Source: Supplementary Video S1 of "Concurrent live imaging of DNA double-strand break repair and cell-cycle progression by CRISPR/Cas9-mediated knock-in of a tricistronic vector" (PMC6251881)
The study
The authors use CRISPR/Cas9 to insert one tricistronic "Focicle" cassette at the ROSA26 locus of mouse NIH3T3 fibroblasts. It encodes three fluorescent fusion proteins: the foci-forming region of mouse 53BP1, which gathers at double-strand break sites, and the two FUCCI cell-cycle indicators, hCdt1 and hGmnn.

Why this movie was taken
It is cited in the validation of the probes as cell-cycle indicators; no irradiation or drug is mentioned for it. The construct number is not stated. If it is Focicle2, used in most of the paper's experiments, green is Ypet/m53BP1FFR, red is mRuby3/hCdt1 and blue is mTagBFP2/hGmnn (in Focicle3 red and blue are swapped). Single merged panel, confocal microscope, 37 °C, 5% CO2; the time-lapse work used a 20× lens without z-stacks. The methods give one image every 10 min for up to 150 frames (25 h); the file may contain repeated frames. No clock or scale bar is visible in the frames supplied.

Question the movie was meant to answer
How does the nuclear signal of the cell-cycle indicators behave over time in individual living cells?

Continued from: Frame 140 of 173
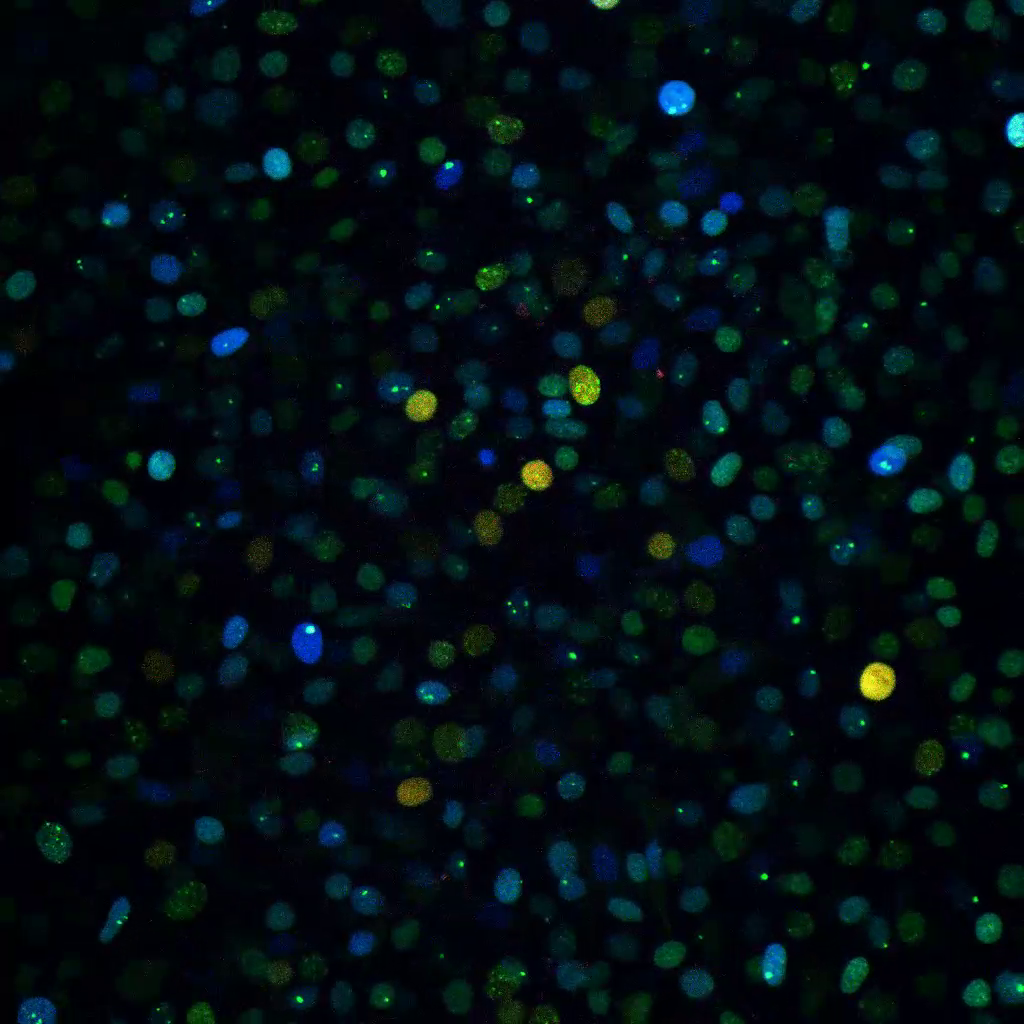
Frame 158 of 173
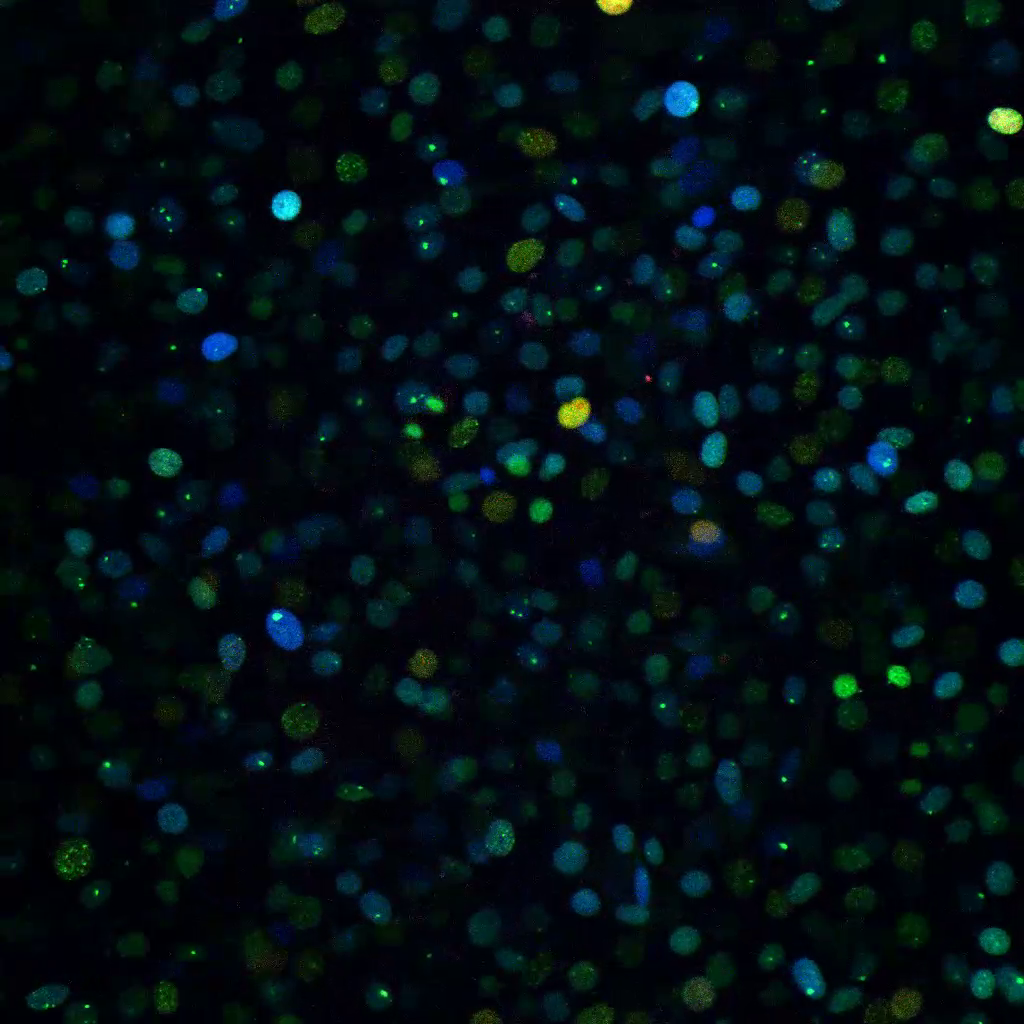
The movie now contains complete cell cycles. The large nucleus toward the lower right, born in the first division, spreads from a smooth compact shape into an angular body, rounds up, and within about 30 min gives two 53BP1-bright nuclei without visible Geminin, which move apart. It has run from mitosis to mitosis in about 20 h at the nominal interval: roughly 15 h until Geminin was clear, then about 5 h to division.

Two central Geminin-rich cells follow in turn, and they are sisters from the later division. One disperses and rounds up still Geminin-positive before leaving a similar pair about 15 h after its birth; the other, to its left, spreads later and has just divided, at about 15.7 h. Both became Geminin-positive after about 10 h, so their shorter cycle comes mainly from a shorter Cdt1 phase. In other NIH3T3 FUCCI pedigrees, sisters also have correlated phase lengths (PMC6564046). The large nucleus's own sister, a third central nucleus, stays whole and becomes smooth, probably progressing through G2. It crosses a Cdt1-rich neighbour, so its brief dual signal is overlap.

A bright dual-positive nucleus at the right edge loses Cdt1 and gains Geminin without dividing, probably as SCF-Skp2 activity marks its S-phase entry. The brilliant Cdt1-rich nucleus keeps both its state and its large focus.

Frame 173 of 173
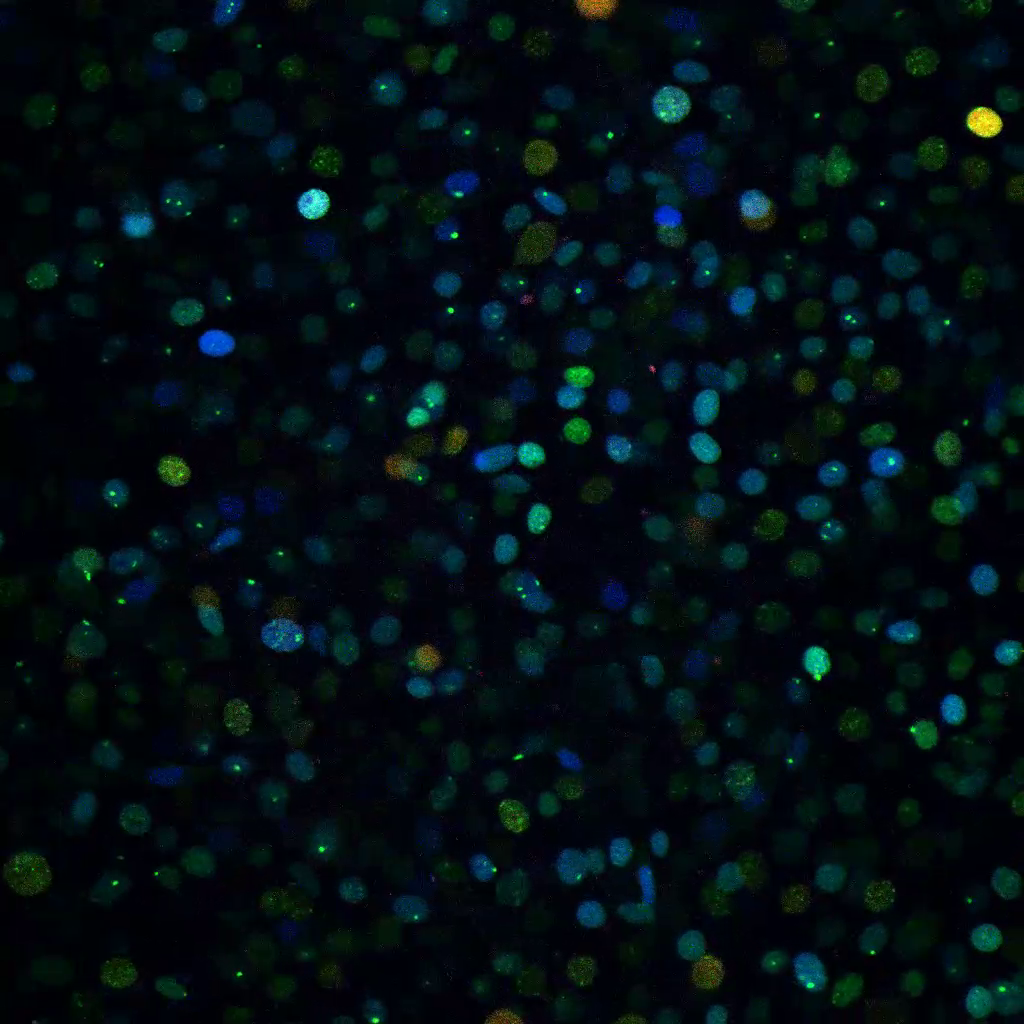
Mitotic exit, Cdt1 rebuilding and S-phase entry all run to the end of the movie. The brightest central Geminin-positive cell, sister of the large nucleus that divided earlier, spreads into an angular haze, then within about 20-30 min (nominal) leaves two compact 53BP1-bright nuclei without visible Geminin. Its cycle lasted almost 22 h against its sister's 20 h, with the difference arising after their near-simultaneous S-phase entry. The new nuclei round up but still lack clear Cdt1. Three slightly older daughter pairs, two central and one at lower right, are gaining Cdt1. The lower-right pair is the oldest, yet one of its nuclei has gained less than the younger central daughters, so time since division is not all that sets this slow step. A very bright Geminin-positive nucleus at the top edge spreads and dims in the last frames, and one above centre enlarges and dims, their envelopes probably just open.

The right-edge dual-positive nucleus loses its remaining visible Cdt1 while keeping strong Geminin, and a left-hand nucleus makes the same shift, both without dividing. Some brilliant Cdt1-rich nuclei, notably one at the top, pale and become mottled with 53BP1, probably starting S phase.

Overall, single nuclei exchange the indicators in the expected order: Geminin loss is abrupt, Cdt1 gain and loss gradual, and sisters keep more similar schedules than unrelated neighbours.

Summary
Timed proteolysis sets each fibroblast's indicator balance. In other FUCCI cells, SCF-Skp2 removes the Cdt1 fragment at S-phase entry, and APC/C destroys the Geminin fragment from mitotic exit through G1 (PMC10958192). The asynchronous population repeatedly crossed both boundaries over about 24 h: of the 173 frames, 28 are repeats at six-frame intervals, leaving 145 distinct images at a nominal 10-min interval.

At mitosis, Geminin-positive nuclei abruptly dispersed their probes, presumably at envelope breakdown. Cells rounded, still Geminin-positive, for 20-40 min, then left two small 53BP1-bright nuclei without visible Geminin. Daughters gained Cdt1 gradually over several hours, except one pair that probably inherited it from a mother still holding some. At probable S-phase entry, nuclei passed through a dual-positive state and lost Cdt1 over hours without dividing. Nuclei followed onward divided about 5-9 h after Geminin became clear. Two sister pairs were followed from one mitosis to the next: about 20 and 22 h for daughters of the first division, about 15 and 16 h for daughters of the frame 41-45 division. Detected nuclei rose from about 210 to 360-380. Many Cdt1-rich nuclei carried large, persistent 53BP1 foci, although no damaging treatment is mentioned.

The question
The movie clearly answers the order of events: Geminin rises as Cdt1 falls without division, Geminin vanishes abruptly at division, and daughters later regain Cdt1. Frames 1-5, 41-45 and 65-69 show mitotic reset, 54-88 Cdt1 rebuilding, and 1-40 and 102-125 S-phase entry. The first division's daughters, followed through frames 5-162, show the whole sequence in single cells.

It only partly answers durations and fidelity. Full cycles were measured in only four bright nuclei, phase lengths depend on when weak signal counts as visible, many nuclei were too dim to classify, and overlap sometimes mimicked dual positivity. The Focicle3 assignment was inferred from this behaviour, and no independent DNA-replication marker confirms S phase.

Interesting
Sisters kept similar schedules even when far apart, while touching unrelated nuclei did not. The first pair lost half its Cdt1 within about 10 min of each other, some 15 h after birth; the second pair became clearly Geminin-positive about 10 h after birth, an hour apart. The interval before Geminin appears accounts for most of the difference between pairs. Other NIH3T3 pedigrees also show sibling correlations (PMC6564046). Inherited regulators of S-phase entry might set the timing; two pairs cannot prove it. Tracking many families alongside a CDK2 activity sensor and p21 would test it.

Large 53BP1 foci persist for hours in Cdt1-rich nuclei, including one migrating nucleus. In sampled frames, about 30-45% of Cdt1-rich nuclei had a prominent focus, against 5-20% of Geminin-rich ones. They may be 53BP1 bodies shielding replication damage inherited into G1 (PMC5751214). Persistence is well supported; origin is a guess. Mild aphidicolin, lineage tracking and γH2AX staining after imaging would test it.

The 53BP1 probe became more finely mottled at the switch in two of the four nuclei followed through a full cycle, and several nuclei looked smoother before dividing. Replicating chromatin may alter probe binding, or replication lesions may resolve. The pattern is uneven, and focus shifts could contribute. PCNA co-imaging with z-stacks and a binding-deficient 53BP1 mutant would help.

By one fixed brightness criterion, the Cdt1-rich share rose from about 20% to 40% of nuclei as the field crowded, while the Geminin-rich share fluctuated between about 6 and 12% without a steady fall. Crowding may be lengthening G1 without stopping the cycle. Confidence in the cause is low, because slow Cdt1 build-up after seeding would look similar. Varying seeding density, then tracking cells and staining for p27 and Ki-67, would test it.

